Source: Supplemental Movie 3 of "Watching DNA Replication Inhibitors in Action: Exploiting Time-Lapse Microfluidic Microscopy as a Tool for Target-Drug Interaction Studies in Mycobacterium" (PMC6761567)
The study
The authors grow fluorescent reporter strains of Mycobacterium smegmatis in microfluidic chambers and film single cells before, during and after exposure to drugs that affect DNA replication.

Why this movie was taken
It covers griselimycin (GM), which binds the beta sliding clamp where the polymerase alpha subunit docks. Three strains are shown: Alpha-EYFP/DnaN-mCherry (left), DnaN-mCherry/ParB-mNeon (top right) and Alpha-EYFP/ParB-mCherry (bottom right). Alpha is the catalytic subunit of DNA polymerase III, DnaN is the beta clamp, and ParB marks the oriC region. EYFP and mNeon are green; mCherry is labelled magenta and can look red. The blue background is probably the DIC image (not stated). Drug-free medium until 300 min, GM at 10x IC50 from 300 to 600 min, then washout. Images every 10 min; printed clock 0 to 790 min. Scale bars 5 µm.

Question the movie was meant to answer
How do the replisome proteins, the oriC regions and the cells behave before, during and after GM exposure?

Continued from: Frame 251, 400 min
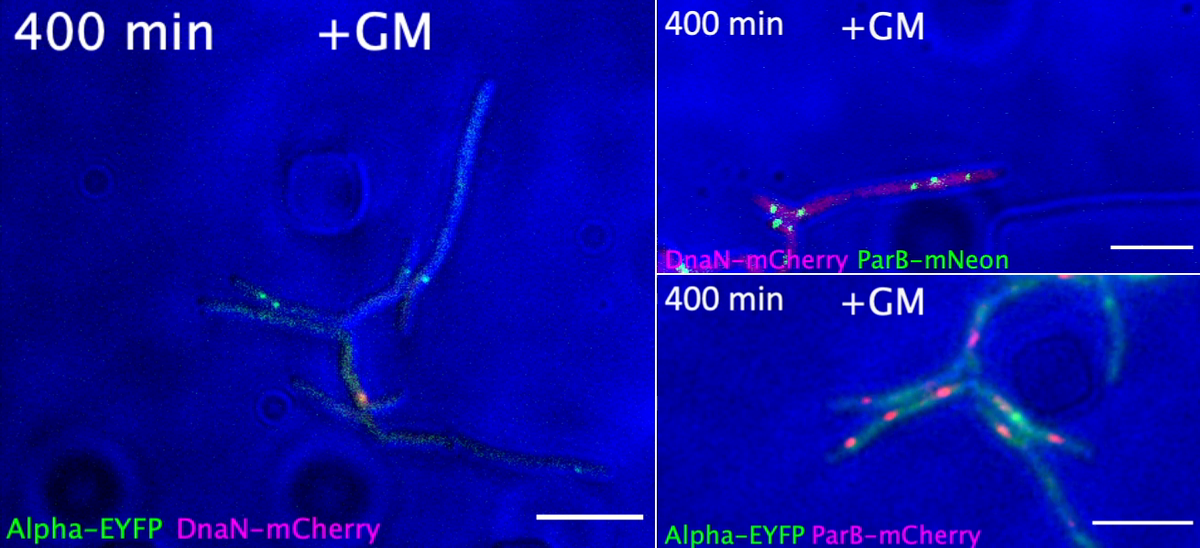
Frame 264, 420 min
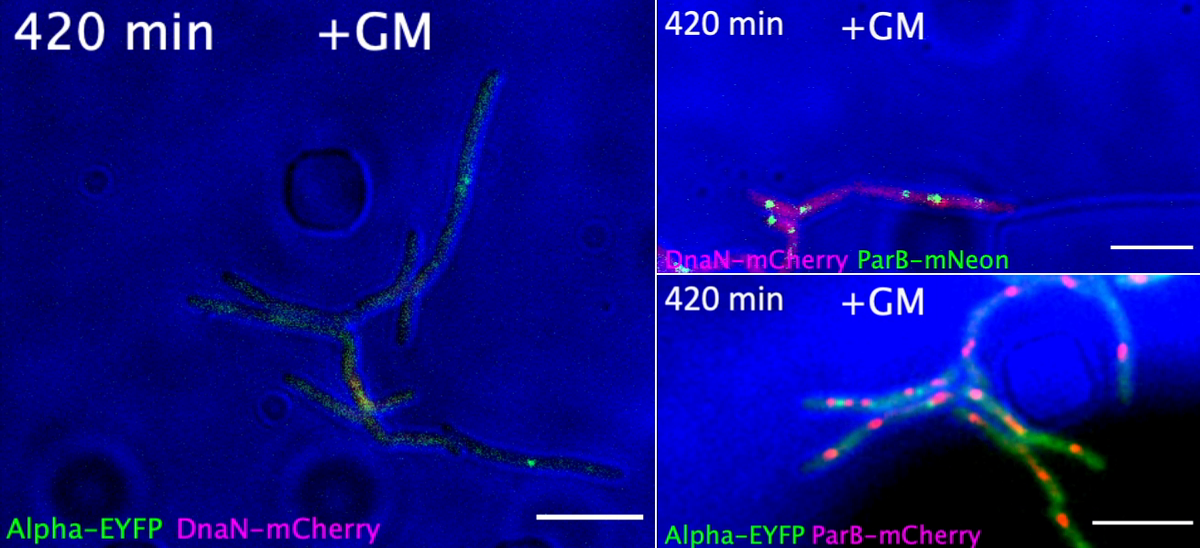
Two hours into griselimycin, origin duplication continues while alpha foci keep appearing without clamps. In the DnaN/ParB family, the outer daughter swings its tip about 2 µm around its junction with the inner daughter by 420 min. The gap in diffuse DnaN at this joint has been there since the V-snap at 370 min, so the bend is the two separated daughters pivoting against each other or the chamber wall, not a new division. Its origins remain in three main regions.

In the Alpha/DnaN lineage, the last DnaN focus spreads into a weaker streak that still holds alpha, and the alpha pair disappears by 410 min. New alpha foci form without visible DnaN in the long lower cell and in the long upper cell, where one holds its place from 410 to 420 min. A notch in the long lower cell at 420 min suggests that it is dividing. Tips still advance 0.6–0.9 µm.

In an outer cell of the Alpha/ParB family, one ParB focus at 410 min becomes a row of three by 420 min, with an alpha focus between the outer two. This is what local initiation would look like, although focus and illumination changed at 420 min, so the count is uncertain.

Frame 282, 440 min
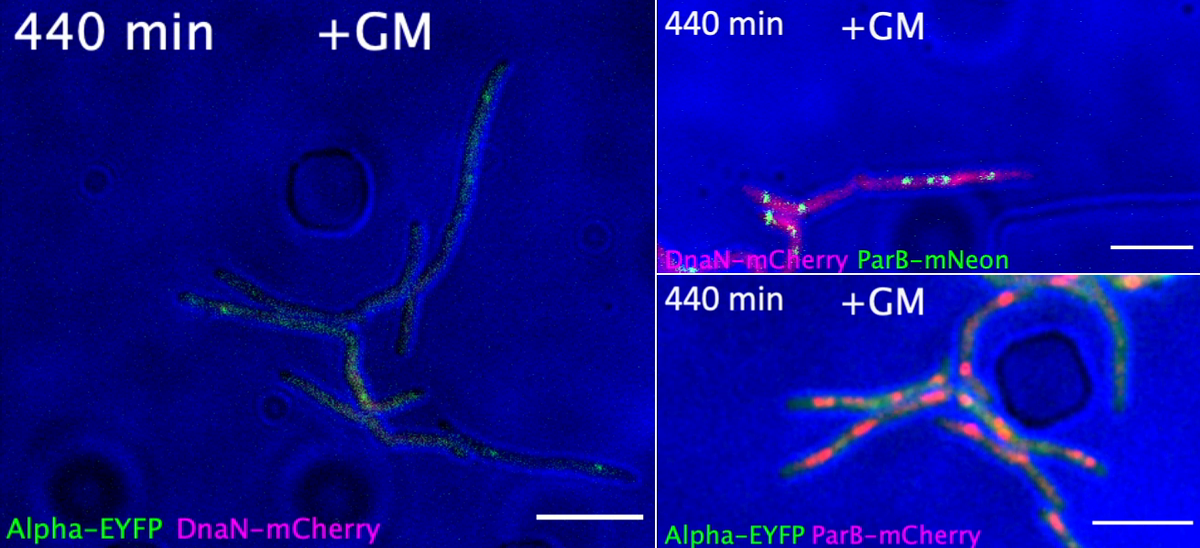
Griselimycin-treated cells keep elongating and dividing about 140 min into exposure, without rebuilding replisomes that contain clamps. The long lower Alpha/DnaN cell separates into two by 430 min, when projecting tips pass each other at the notch. Its earlier alpha focus is replaced by one about 3 µm closer to the far tip, which persists to 440 min. In the long upper cell an alpha focus stays at nearly the same position from 410 to 440 min with no DnaN beneath it. Some polymerase is therefore held in place for about 30 min without visible clamps, which fits stalled or repair sites better than travelling forks. The last DnaN streak weakens.

The outer DnaN/ParB daughter swings back by roughly 2 µm, as expected for two cells hinged at an old division site. One origin focus there becomes a close pair, with slightly patchy DnaN nearby.

In the Alpha/ParB family, the cell that showed three ParB foci still carries several. In its neighbour one ParB focus looks double at 430 min, but the streak at 440 min coincides with a blurred and brighter ParB signal throughout, so it cannot be counted as origin multiplication.

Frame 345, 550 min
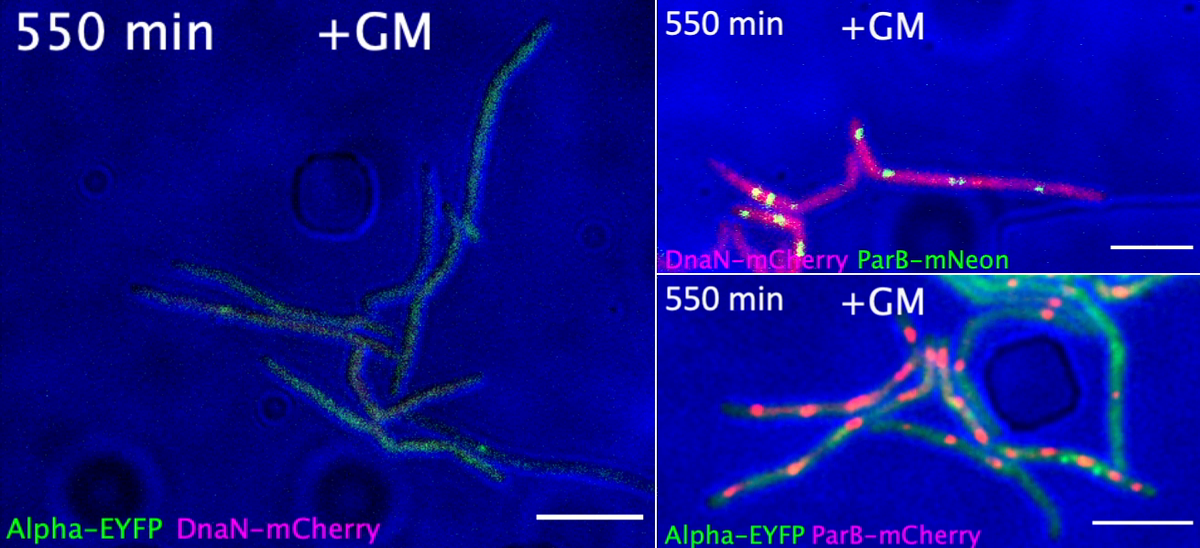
Griselimycin-treated cells still grow, divide and segregate origins nearly two hours later. In the DnaN/ParB family, the old division joint sprouts a new pole that lengthens to about 3 µm by 550 min. Four main origin regions spread through the outer cell, one into this new pole, while its other tip advances about 4 µm. DnaN stays diffuse but brightens, so clamp protein is probably accumulating without being loaded into foci. In the Alpha/DnaN lineage two more junctions, in the long upper cell and at the central bend, develop paired projecting tips by 470 min, which indicates further V-snaps in drug. By contrast, a long Alpha/ParB cell beside the pillar extends about 3.5 µm around one small, unsplit ParB focus, so origin duplication lags there.

Polymerase still assembles locally. In the curved central Alpha/DnaN cell, alpha foci build from 490 min and hold nearly the same place until 530 min over at most faint DnaN, then disperse by 540 min. In one Alpha/ParB cell, alpha foci persist between multiplying ParB foci from 500–510 min, suggesting renewed initiation or repair attempts. Inhibition thus varies between cells. The ParB streak at 440 min returns to discrete foci by 450 min.

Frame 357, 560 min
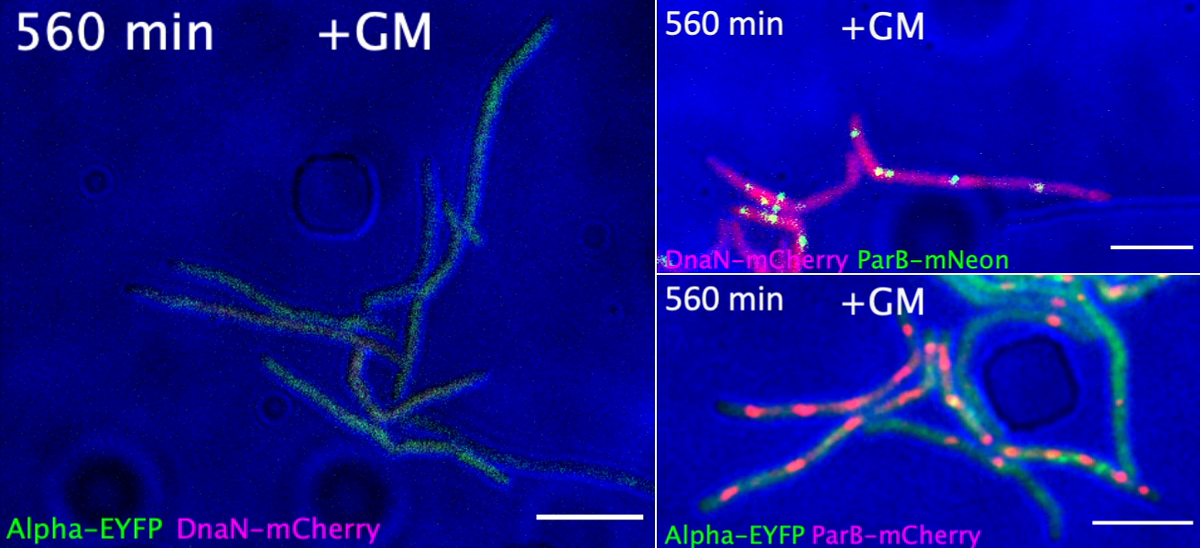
Four hours and twenty minutes into griselimycin, cells still build wall at their tips, but polymerase assemblies remain short-lived. In the Alpha/DnaN lineage, the last clear alpha focus, in the cell beside the lower junction, has dispersed by 560 min and DnaN remains faint and diffuse, while tips advance roughly 0.2–0.3 µm. This fits brief polymerase binding without stable clamp contact.

In one Alpha/ParB cell, the alpha foci between ParB foci have weakened, so even that longer-lived assembly does not look stable. Alpha now overlaps one ParB focus beside the pillar, perhaps another initiation or repair attempt.

In the outer DnaN/ParB cell, the origin region beside the new pole becomes a close pair, yet the neighbouring pair merges into one focus. Replicated origins may be moving apart and together without completing segregation, so a doublet need not mean a new duplication; small focus shifts could also contribute. Crowded ParB foci in the neighbouring cells are similarly ambiguous.

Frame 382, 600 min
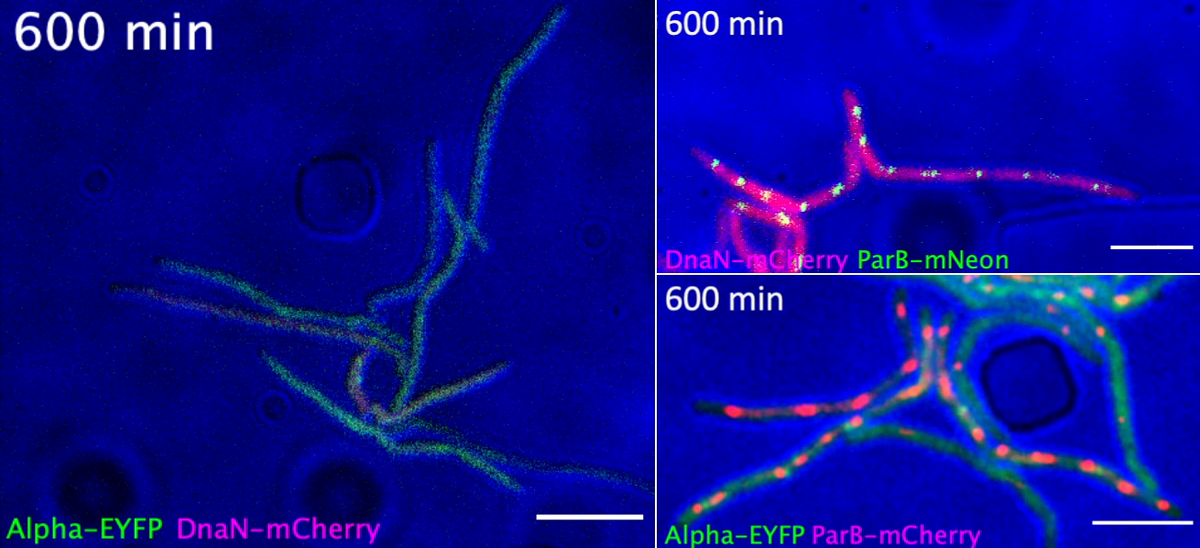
Origin regions now spread and multiply while griselimycin is still present, without stable replisomes. In the outer DnaN/ParB cell, four or five ParB foci at 560 min become about seven by 570 min and eight by 580 min. They remain spaced out at 600 min, including a pair about 1.8 µm apart in the newer pole. DnaN stays diffuse throughout. Nearly every origin region has a partner within 20 min, which suggests that already copied sister origins are coming apart together, though short synthesis around oriC may also continue. Sharper focus could add to the count.

In the Alpha/DnaN lineage, alpha foci appear in different cells at 570, 580 and 590 min. Most fade by the next time point, but one in the curved central cell spans 570–580 min over only faint DnaN, so polymerase engagement is still failing to build a lasting replisome. Tips advance roughly 0.5–1.2 µm.

In the Alpha/ParB family, one near-polar ParB focus becomes a pair, yet the cell beside the pillar keeps a single focus, so responses still differ. Drug washout starts only at 600 min, so none of this is recovery.

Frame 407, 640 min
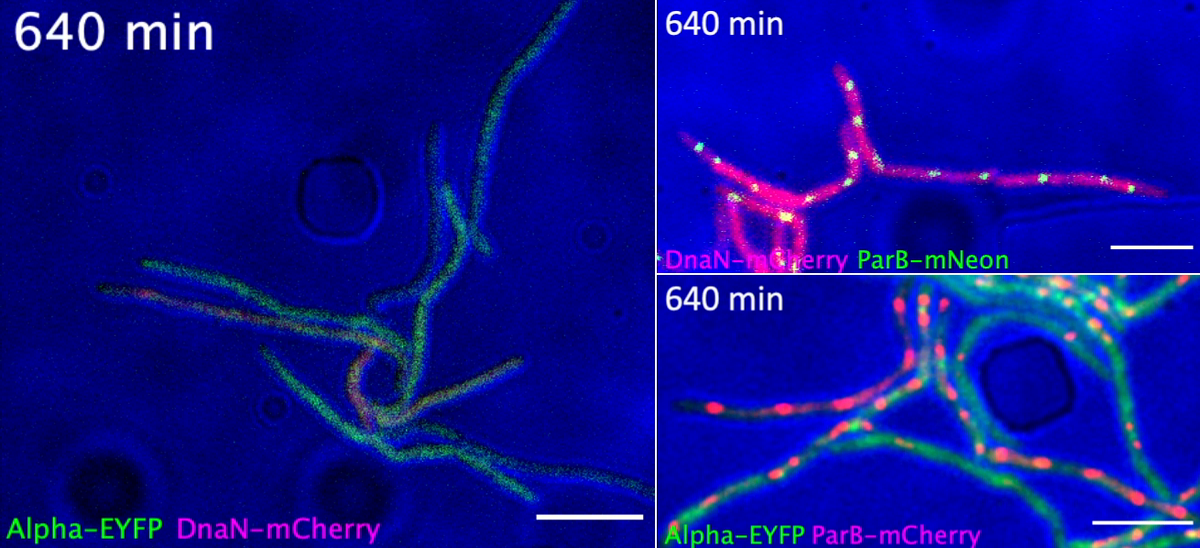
Forty minutes into washout, clamps begin to gather at one lasting site, while most cells have not yet rebuilt visible replisomes. In the Alpha/DnaN lineage, DnaN collects about 2 µm behind the tip of the lower of two parallel cells by 620 min and strengthens through 640 min. Alpha shows no clear matching focus, so this could be early loading at a restarting fork or repair site, or clamps still carrying griselimycin that cannot recruit enough polymerase. Tips there advance about 0.7 µm.

In the outer DnaN/ParB cell, DnaN stays diffuse and the origin number is maintained, with about six regions along the long arm and two in the newer pole. The closest pair, near the tip, widens from about 0.7 to 1.6 µm. This steady separation supports real sister origins at 600 min rather than a change of focus. The tip advances nearly 2 µm, and a gap in DnaN between two origins at 640 min suggests a forming division.

In the Alpha/ParB cell beside the pillar, alpha gathers on the single origin at 620 min and the ParB focus splits into two, about 1 µm apart by 640 min. Polymerase arriving as the origin divides suggests that its long-delayed initiation has resumed.

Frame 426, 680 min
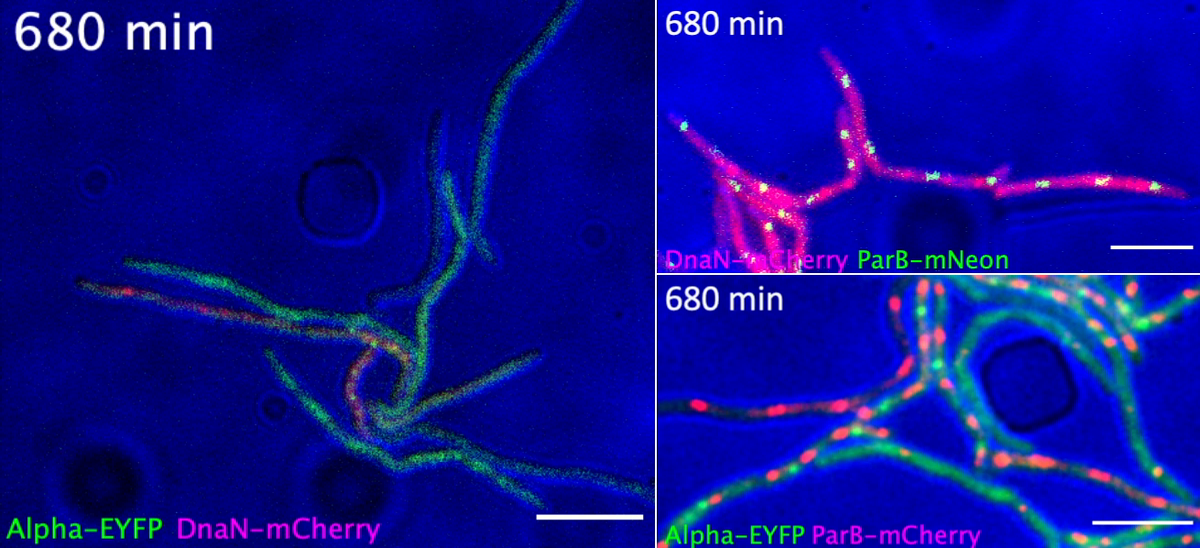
About 80 min into washout, origin segregation is recovering more clearly than stable replisome assembly. In the Alpha/ParB cell beside the pillar, the two ParB foci move steadily apart, from about 1 to 3.4 µm in 40 min, as expected for ParA-driven movement of sister origins. This supports my reading that its delayed cycle resumed. Alpha gathers between or beside them at 650–670 min, so polymerase may be copying the origin region. Alpha foci also appear between ParB foci in neighbouring cells at 680 min, though they are too new to call stable.

In the Alpha/DnaN lineage, the near-tip DnaN focus persists as the tip advances about 1 µm, still without clear alpha. More DnaN patches appear along the same cell and where it curves near the centre by 660–680 min, the latter with some alpha. A bright alpha focus at the lower junction lasts only the 670 min time point, so polymerase binding remains brief there.

The outer DnaN/ParB arm develops a projecting pole between origins by 650–660 min, probably another V-snap. Division thus proceeds while DnaN is still mostly diffuse.

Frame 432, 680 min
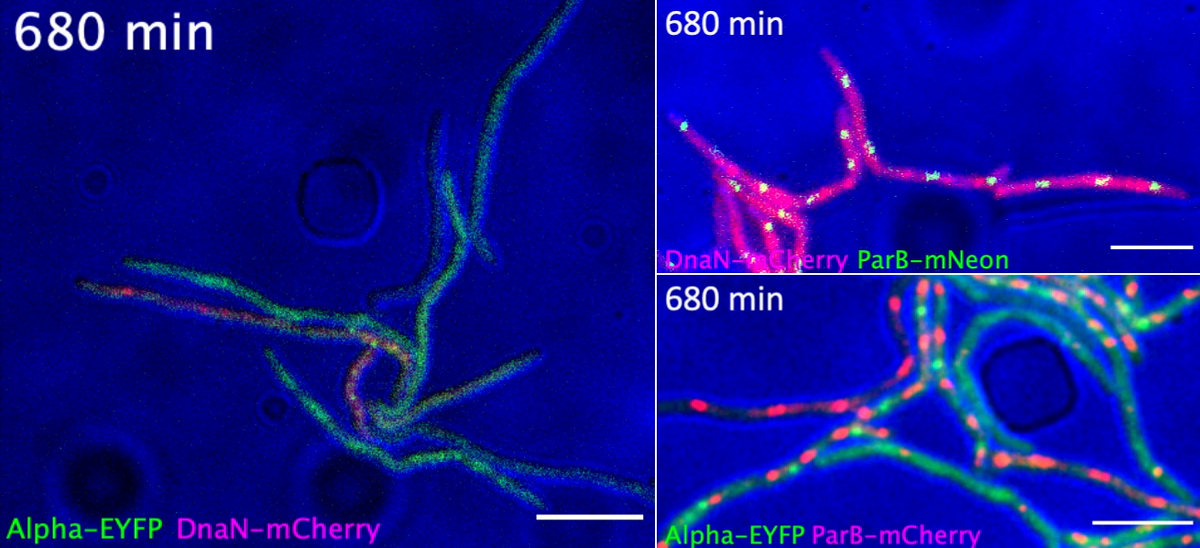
The cells have not advanced: the clock stays at 680 min and every DnaN, alpha and ParB focus keeps its place and strength, so this is the same time point held on screen. The unchanged alpha foci between ParB foci in the Alpha/ParB family therefore cannot count as evidence that polymerase assemblies have become stable, and the unmoving origins beside the pillar do not mean segregation has paused.

Recovery 80 min after washout stands as described: origins are separating and cells are still dividing, while DnaN is mostly diffuse and the near-tip DnaN focus in the Alpha/DnaN lineage still lacks clear alpha. The useful test is whether alpha joins that clamp focus at later time points, as expected if griselimycin leaves the docking pocket, or whether the focus disperses without it.

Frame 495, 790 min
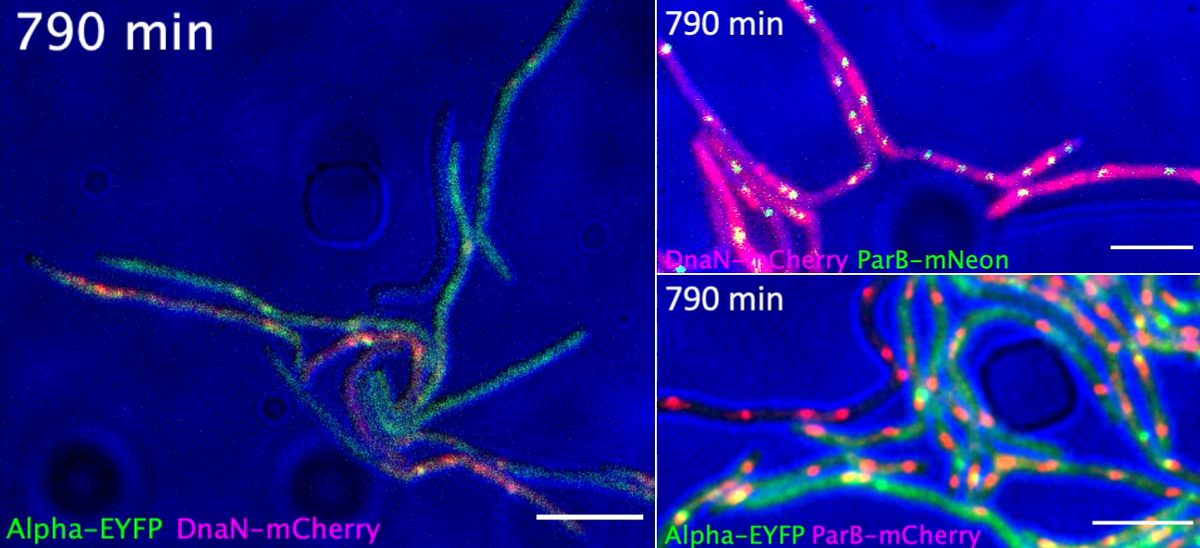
Up to 190 minutes after washout, replisome assembly returns in most cells of the Alpha/DnaN lineage, but at different times. The near-tip DnaN focus strengthens by 720 min and then elongates, with alpha now overlapping it. DnaN also gathers in the curved cell near the centre and, from 720–740 min, in a lower cell previously dominated by diffuse alpha. The upper parallel cell and the long upper cell follow from about 750 min, and the cell at the upper junction gains a single focus with both proteins at 780–790 min. This favours replication restarting as griselimycin leaves the docking pocket, and weakens my idea of clamps left unable to recruit polymerase. One of these cells snaps apart by 750 min and its tip advances about 2.5 µm.

One cell does not recover. The dim cell beside the upper junction, which kept growing in drug, advances only about 0.3 µm after 680 min, with almost no signal from either protein. It may be dying.

Alpha now holds bright foci for several time points in parts of the Alpha/ParB family, while the cell curving round the pillar gains spaced ParB foci, so origin duplication and segregation continue there.

The DnaN/ParB division is confirmed: the projecting pole lengthens to roughly 5 µm and origins move into it. DnaN stays mostly diffuse and partly saturated, so replisome recovery there is unproven.

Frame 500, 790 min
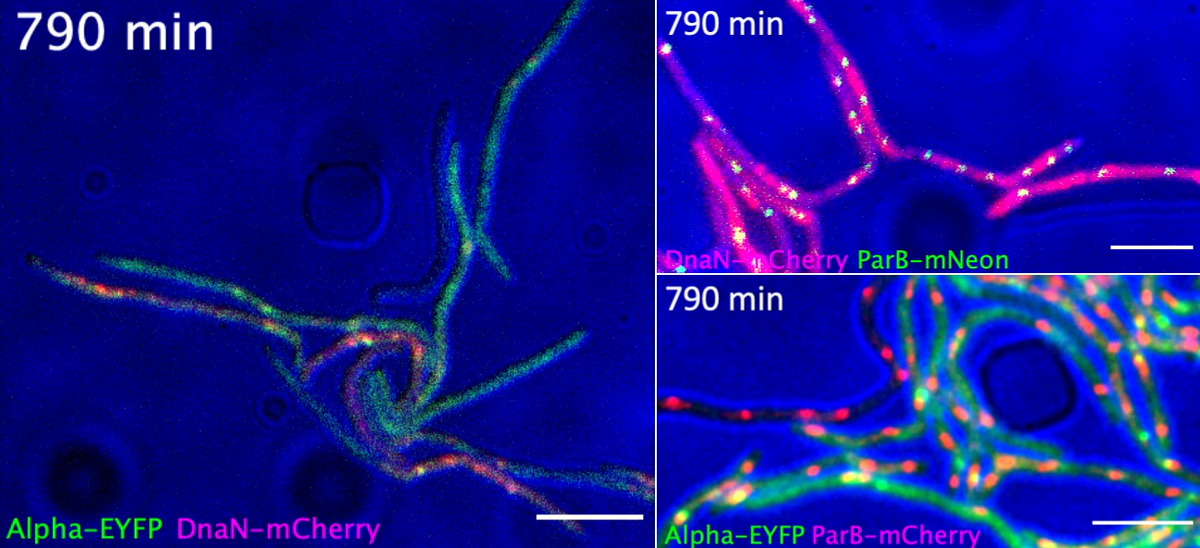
The cells show no further biology here: the clock stays at 790 min and every DnaN, alpha and ParB focus keeps its place and strength, so this is the final time point held on screen. The lack of movement does not mean that recovering replisomes have become stable or that growth has stopped.

The recovery at 190 min after washout therefore stands as described. DnaN with overlapping alpha marks probable restarted replication in most of the Alpha/DnaN lineage, now including the cell at the upper junction. The straight cell pointing away from the lower junction remains alpha-diffuse, and the dim cell beside the upper junction shows almost nothing. Origins are spaced along the arms of the DnaN/ParB family, but DnaN there is still largely diffuse.

In the Alpha/ParB family, one dark-bodied outer cell carries spaced ParB foci with almost no alpha signal. It belongs to this lineage, and its alpha faded gradually from about 540 min while it kept growing and its ParB stayed bright. That fits dilution of tagged polymerase it no longer makes better than sudden lysis, so a missing alpha focus there cannot be taken as failed docking.

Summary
*M. smegmatis* copies its chromosome with alpha tethered to DNA by the DnaN clamp, while ParB-bound origins move apart. Without drug (0–300 min), DnaN and alpha formed overlapping foci, often between separating origins. One DnaN/ParB cell probably initiated its two sister chromosomes about 20 min apart. A round lasted nearly two hours, and cells grew at their tips and V-snapped.

Griselimycin did not collapse replisomes at once: alpha still overlapped DnaN at 310–320 min. From 330 min clamp foci vanished, and alpha increasingly stood alone; at one junction it stayed for at least 20 min after DnaN had gone. By 470 min DnaN was almost entirely diffuse, and in the DnaN/ParB strain that diffuse signal roughly doubled by 600 min. Cells nevertheless elongated and divided repeatedly, and origins multiplied, with one cell going from four main regions to about eight foci between 550 and 580 min.

After washout, a delayed origin split by 630 min as alpha gathered on it, and DnaN gathered at one site by 620–640 min. By 790 min DnaN foci with alpha had returned in most Alpha/DnaN cells.

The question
The movie answers it partly. Overlap of alpha and DnaN (200 min) gives way to scarce clamps and isolated alpha foci (400 min), then diffuse signal (600 min), with uneven recovery (790 min). No strong alpha focus lacked DnaN up to 320 min, whereas nearly half did at 330–440 min and about two thirds at 450–590 min. Griselimycin therefore probably destabilises clamp assemblies, rather than simply releasing alpha from clamps that stay on DNA. Growth, division and origin separation continue.

The evidence is weaker for mechanism: there are few lineages, no untreated time-matched control and no direct measure of DNA synthesis. Focal drift and rising, partly saturated DnaN could hide foci, and DnaN/ParB cells never clearly rebuilt them. In the companion novobiocin movie of these reporter strains, many DnaN foci outlasted the first two hours of drug and overall DnaN signal stayed flat, so neither the early clamp loss nor the rise is general to drug exposure.

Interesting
1. Alpha formed foci without visible DnaN (330–590 min), some holding one place for about 30 min. Other replisome proteins or repair sites may hold polymerase when clamps are gone. Moderate confidence, since faint clamps could be missed. Test: image alpha with DnaB helicase or SSB during exposure, and track single alpha molecules.

2. ParB foci multiplied without lasting clamp foci (380–600 min) and the number held after washout. Cells may repeatedly copy only the oriC region, or separate origins copied earlier. Moderate confidence in the increase, low in the cause. Test: measure ori-to-ter ratios by sequencing, block initiation by depleting DnaA, and stain DNA to see whether newborn cells receive complete chromosomes.

3. Two cells lost signal in different ways. An outer Alpha/ParB cell lost about two thirds of its alpha between 540 and 700 min while growing with bright ParB foci, so it was probably alive and diluting tagged polymerase. A dim Alpha/DnaN cell grew in drug but almost stopped after 680 min. The changes are fairly certain, their causes are not. Test: add a membrane-integrity dye, measure alpha transcription and follow regrowth.

